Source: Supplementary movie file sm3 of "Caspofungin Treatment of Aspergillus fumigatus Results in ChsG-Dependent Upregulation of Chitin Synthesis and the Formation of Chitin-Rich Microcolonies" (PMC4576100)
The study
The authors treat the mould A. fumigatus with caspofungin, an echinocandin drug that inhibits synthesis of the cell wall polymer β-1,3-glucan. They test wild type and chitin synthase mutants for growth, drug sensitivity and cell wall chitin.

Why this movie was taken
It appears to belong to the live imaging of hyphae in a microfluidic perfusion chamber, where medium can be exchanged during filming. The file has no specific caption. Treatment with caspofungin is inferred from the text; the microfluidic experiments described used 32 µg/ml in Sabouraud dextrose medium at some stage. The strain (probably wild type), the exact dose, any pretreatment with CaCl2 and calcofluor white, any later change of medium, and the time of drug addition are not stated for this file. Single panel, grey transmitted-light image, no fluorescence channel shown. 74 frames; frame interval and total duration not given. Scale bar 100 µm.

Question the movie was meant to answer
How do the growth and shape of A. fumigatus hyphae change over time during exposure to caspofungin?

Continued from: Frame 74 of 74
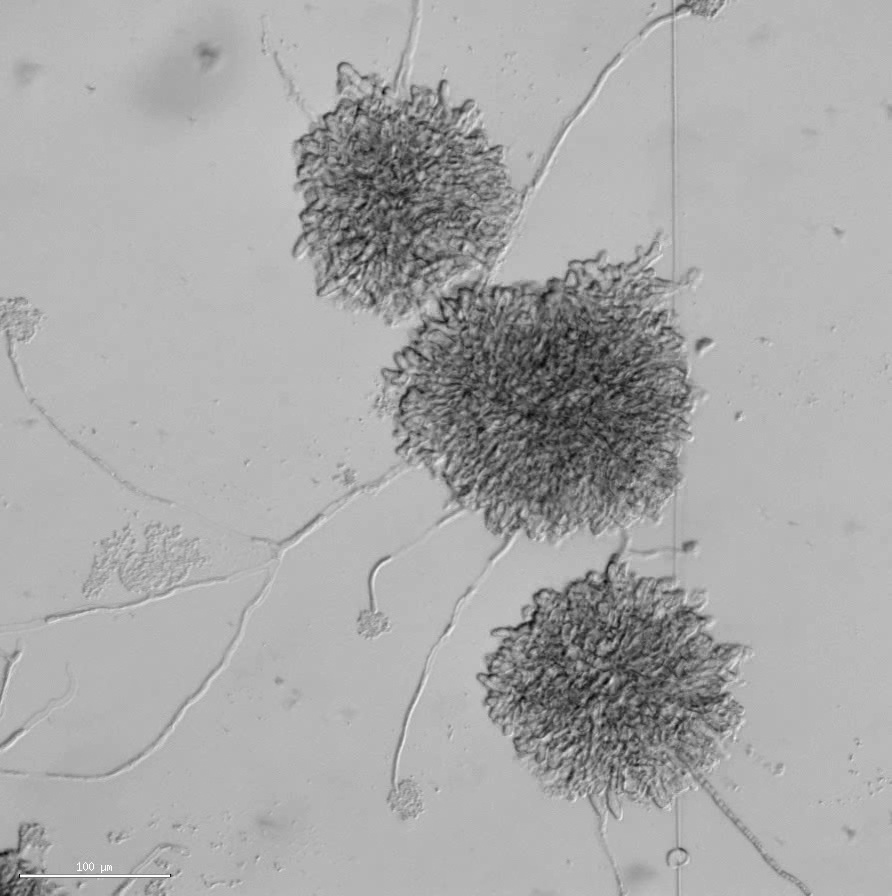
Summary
Hyphae extend by adding new wall at turgid apices, where β-1,3-glucan normally carries much of the load. In frames 1–4 leading tips grew about 40–50 µm per frame. In frames 3–6 most burst, releasing granular cytoplasm, and those long hyphae never resumed extension. This fits caspofungin weakening the apex, with septa, probably plugged, protecting subapical compartments. By frames 8–11 survivors were branching. Between about frames 10 and 21 apparently spent central tubes regained contrast and sprouted, probably by intrahyphal growth in one and by intrahyphal growth or refilling in the others. Until about frame 51 new growth went into crowded, often rounded lobes, with repeated local lysis, so three compact colonies gained biomass but spread slowly. From about frame 56 lobes narrowed unevenly, and by frame 68 most branches pointed outward. At frame 74 the colonies nearly touch and carry short fingers, though tips probably burst at frames 72 and 74. A companion fluorescence movie of this field, probably calcofluor white, shows new lobes staining roughly two to four times brighter than old hyphae. This supports chitin-rich wall, although overlap adds signal and glucan was not measured. Real time is unknown.

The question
Under presumed caspofungin exposure, growth passes from fast polarized extension (frames 1–4) through apical lysis and arrest (3–6) to subapical regrowth as stunted, swollen branches (8–51), then to narrower, radial branching (56–74). The long-hypha form does not return. Frames 1, 21, 51, 68 and 74 show this sequence. The movie answers the descriptive question clearly for this one colony, but only partly as a drug effect: strain, dose, addition time, medium changes and frame interval are unstated. A labelled companion experiment helps, because its tips stayed intact in drug-free medium and burst after 32 µg/ml caspofungin. It was later returned to fresh medium, so an unmarked change here cannot be excluded. This movie cannot establish whether late recovery occurred with the drug still present, or whether glucan or chitin carried the load.

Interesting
First, visible regrowth of this colony concentrates at three sites near older branch points, while distal segments that keep strong contrast stay arrested (frames 21–74). Surviving compartments may differ in nuclei, reserves or septal sealing, or the distal segments may be dead. I am confident of the pattern, not the cause. Viability and nuclear reporters, plus a Woronin body mutant, would test this.

Second, the move from rounded lobes to outward branches is staggered: the right half of the central mass is already partly radial by frames 46–51, whereas part of the upper cluster still carries round lobes at frame 65. A single trigger such as a medium change seems less likely than local adaptation or crowding, though a slow shared change remains possible. Low to moderate confidence. Logged perfusion, drug washout and glucan synthase imaging would separate these.

Third, the central stem, side branch and base of the long central hypha appear to be reoccupied after lysis (frames 9–21), and in the last an inner stretch visibly advances before its end bursts. Spent walls might shelter or guide regrowth, but refilling of the original compartment is also known (PMC12884456). Moderate confidence. Cytoplasmic GFP with a wall stain in confocal time-lapse would show whether new hyphae grow inside old ones.

